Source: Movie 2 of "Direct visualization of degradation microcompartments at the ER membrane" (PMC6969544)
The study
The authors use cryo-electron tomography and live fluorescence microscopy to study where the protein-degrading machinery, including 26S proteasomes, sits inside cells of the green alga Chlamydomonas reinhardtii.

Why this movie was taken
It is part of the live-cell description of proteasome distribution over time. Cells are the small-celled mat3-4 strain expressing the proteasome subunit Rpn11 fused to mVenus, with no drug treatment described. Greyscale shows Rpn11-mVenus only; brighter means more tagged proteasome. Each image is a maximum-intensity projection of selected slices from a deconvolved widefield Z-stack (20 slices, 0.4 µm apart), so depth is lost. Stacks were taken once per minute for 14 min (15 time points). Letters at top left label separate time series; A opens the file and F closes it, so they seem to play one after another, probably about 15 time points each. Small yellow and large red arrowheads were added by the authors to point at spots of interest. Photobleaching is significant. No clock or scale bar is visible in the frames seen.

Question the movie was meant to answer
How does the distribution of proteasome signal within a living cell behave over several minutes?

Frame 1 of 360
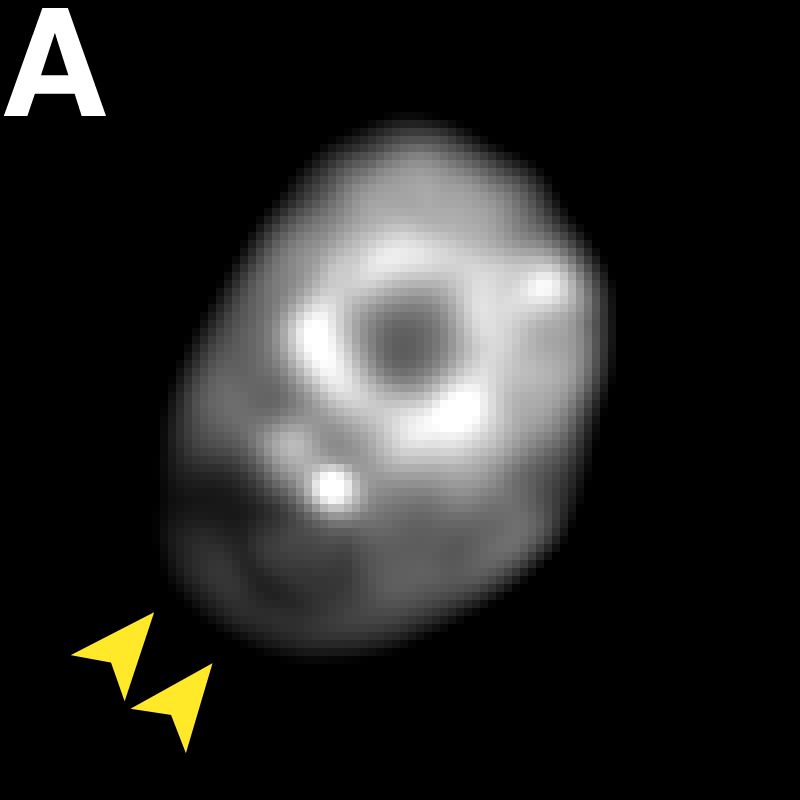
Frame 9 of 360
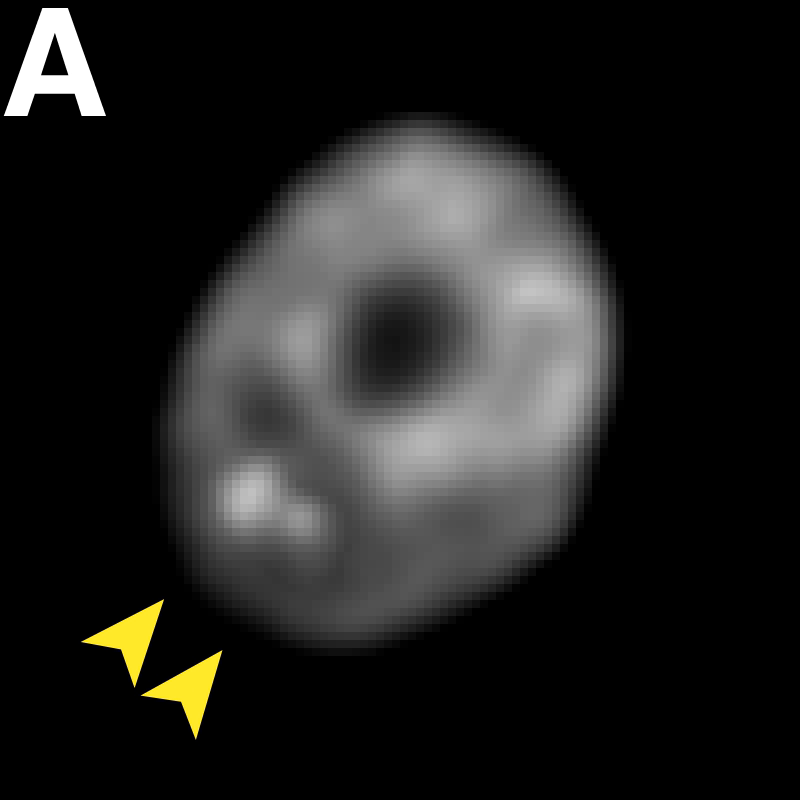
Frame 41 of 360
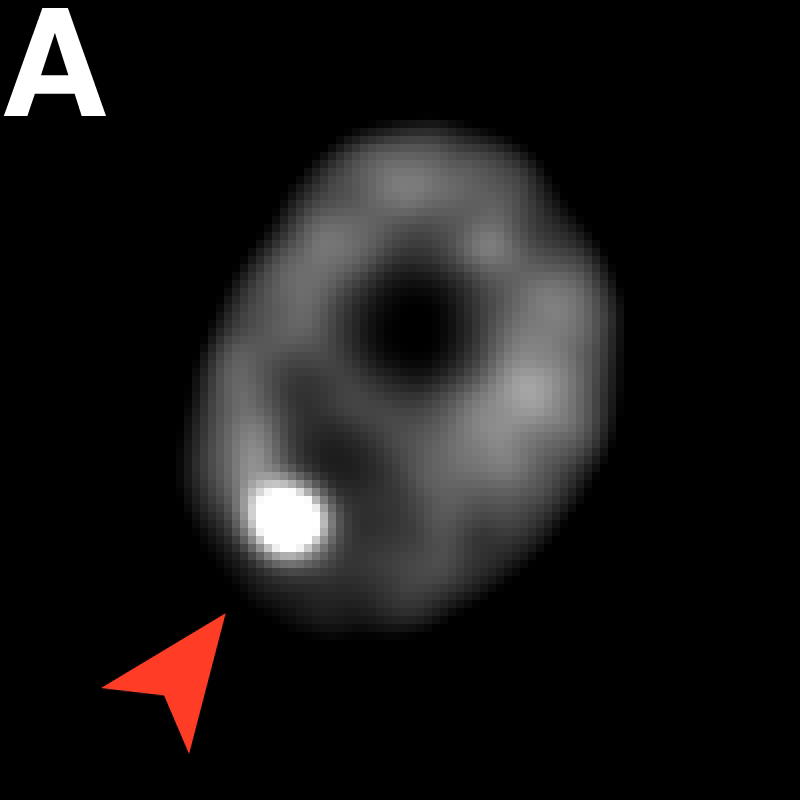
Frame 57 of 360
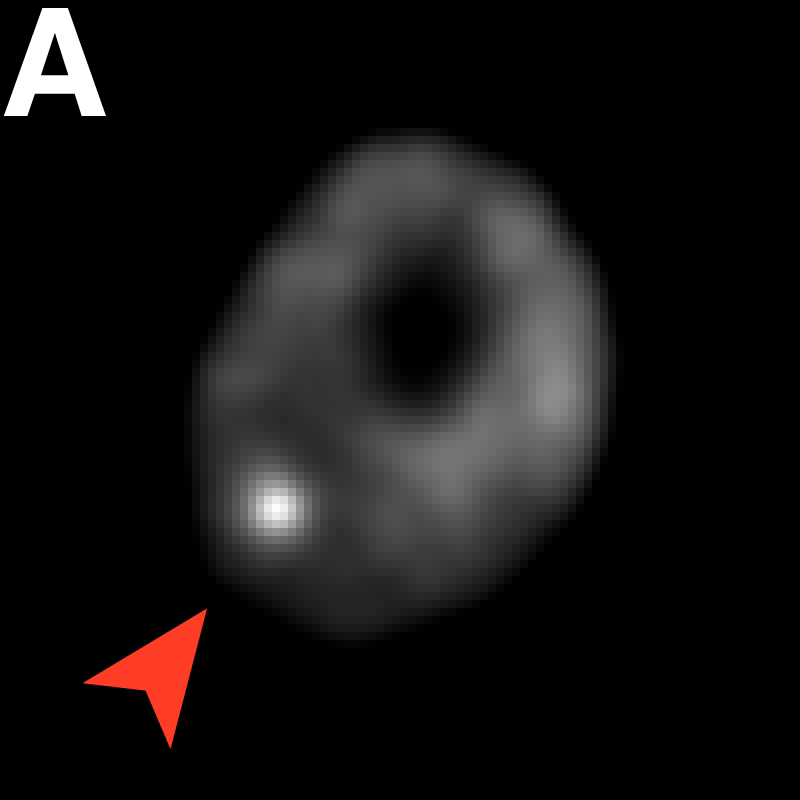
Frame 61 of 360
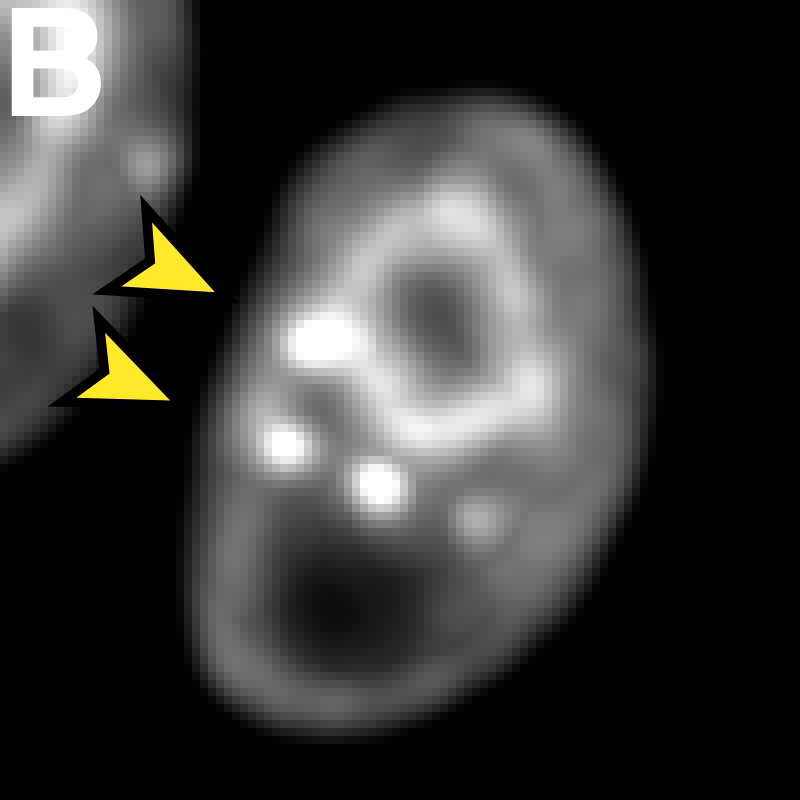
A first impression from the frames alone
Proteasome enrichment at the nucleus is lost early in every cell. Seen: all six cells open with a bright nuclear shell. It is strongly reduced within about four minutes (A by frame 9, B by 77, C by 133-137, D by 194, E by 257, F by 316), while the cytosol usually fades less. In E the neighbour's ring fades at the same time. Known: yeast proteasomes leave the nucleus and form cytosolic condensates under some stresses. Inference: repeated imaging may stress the cells and trigger export or release from the envelope. Uniform bleaching does not explain the compartment difference, but initial clipping, haze and focus drift contribute.

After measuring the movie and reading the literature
Nuclear proteasome ring fades; export is unproven
In all ten filmed algal cells the bright ring of tagged proteasomes around the nucleus fades within minutes, probably in large part because the tag bleaches over a steady chloroplast glow, but small cytosolic spots in the same cells do not fade with it, which bleaching alone does not explain.

The decisive controls for the claimed cause are missing: no untagged strain, fixed-cell bleach rate, unilluminated cells or full stacks. Cause is therefore untested.

What is seen: many Chlamydomonas proteasomes are tethered at nuclear pores, so Rpn11-mVenus outlines the nucleus; others form cytosolic puncta near the ER. In 10 of 10 featured cells (six here, four in Movie 1) the nuclear ring dims to a median 0.57 by 4 min, while the periphery keeps 0.91. Ring contrast over the periphery halves or worse by 3-5 min in all ten. Clipping at the first minute makes true loss larger; focus or slice changes add noise, notably in D and F.

The comparison offered does not establish export. The outer zone is largely chloroplast (Figs S3 and S4). With 500-nm excitation and 535/30-nm emission, an autofluorescence floor is expected; it is documented in plants, where green emission can even grow under 488-nm light. A bleaching tag over such a floor looks like selective loss from the tagged structure. Ring and nuclear interior fall together (r 0.90-0.97), and the zone outside is brighter at 4 min than at the start in only 2 of 10 cells. The authors report fairly rapid photobleaching. I put bleaching over a floor at about 50% as main cause; the floor is inferred.

The strongest contrary result is the puncta. All 12 tracked puncta keep more excess at 3-5 min (median 0.96, range 0.59-2.48) than any ring keeps contrast (0.50 or less). The three not clipped early also hold (0.91, 1.50, 2.48), and random starts show no rise. Uniform bleaching with fixed distribution is thus rejected as a full account. Puncta must be refilled, bleach more slowly, or contain other fluorescence. Several do end below their start by 14 min. A spot on E's envelope vanishes while a cytosolic spot persists, but spots beside the envelope in B and C do not vanish. Non-nuclear excess also falls by a smaller fraction in 9 of 9 usable cells, as release or an underestimated floor would both give. Against large transfer, puncta gains are tens of units against 350-1,170 lost from the projected nuclear zone. Release into diffuse cytosol is not excluded; I give real release about 28%.

The paper shows the fade in S3 and S4 under photobleaching but does not analyse it; it already reports puncta forming beside the envelope, moving outward and brightening on fusion. MG132 in this strain moves proteasomes the other way. Yeast proteasomes leave the nucleus under starvation. My searches found no light-triggered release in Chlamydomonas. Verdict: fade confirmed, export undecided, mainly a caution about nuclear/cytosolic ratios in these ten series.

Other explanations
(a) Real release from the envelope or export on top of bleaching: ~28%. For: the 12/12 puncta result; E's bright spot on the nuclear envelope goes 41 to 6 in 5 min while a cytosolic spot in the same cell stays 59 to 57; non-nuclear excess falls by a smaller fraction than nuclear excess over 4 min in 9/9 cells with positive values (OA negative, not usable). Against: puncta gains are at most tens of units against 350-1,170 lost from the projected nuclear zone by 4 min, so puncta cannot hold most of it; no transient perinuclear rise in 8/10; slower non-nuclear fall is also expected if the floor is underestimated; MB and MC spots beside the envelope do not vanish as E's does (MB 38 to 62, MC 47 to 31), and E's may have left the slices. (b) Slower mVenus bleaching, or non-mVenus autofluorescence, in puncta: ~12%; F's static edge spot that triples is a candidate; untested. (c) Focus/slice drift as main cause: ~5%; against, the ring declines in 10/10, dark nuclei stay visible, hardware autofocus. (d) Nonlinear display or deconvolution softening a thin shell: ~5%, untested. (e) Splicing or duplicate frames: none beyond 4-frame holds, rejected.

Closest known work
Nearest opened: PMC6969544 (source): same cells, bleaching stated, ring fade displayed but not analysed. PMC4814121 (opened, passages): chloroplast autofluorescence in YFP-range detection and its rise with 488-nm light; same confound, in liverwort/Arabidopsis by confocal laser. PMC6271172 (opened, passages): bleaching over a background that differs between nucleus and cytoplasm; same formal idea, lipid probes. PMC11920827 (opened, passages): yeast proteasomes leave the nucleus for condensates on glucose starvation, and re-enter within minutes on recovery; different trigger. PMC6532418 (opened, passages): yeast review; export route unknown; cites envelope-tethered Chlamydomonas proteasomes. PMC12781625, PMC8467775: abstracts only. Left as new: only the unexplained divergence of puncta from ring (12/12 puncta in 9 cells); fusion-related brightening is already in the source.

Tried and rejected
Single shared decay: first component 88-96% of variance but dominated by the ring; fitted ring tau 2.1-5.3 min, whereas perinuclear tau runs from 2.3 min to the 30-min bound and periphery also varies, which counts against uniform bleaching without a drifting floor. Does the perinuclear zone follow the chloroplast or the ring: step correlations weak for both (0.17, 0.11), and level correlation is slightly higher with the ring (0.78 against 0.62), so undecided. Excess budget with the late periphery as floor: partly circular and negative in places, rough magnitudes only. My first draft quoted selected puncta and one favourable time point; replaced by all 12: at 14 min several are below start (B-central 60 to 43, C 64 to 46, OD-lower 56 to 36, OB-lower 41 to 32). Some puncta fuse (A, F, D, E), and wide-window tracks may swap spots (steps up to 31 px), so a tight window and a null were run; OB-upper is 0.45 at 7-9 min. F periphery at t14 failed.

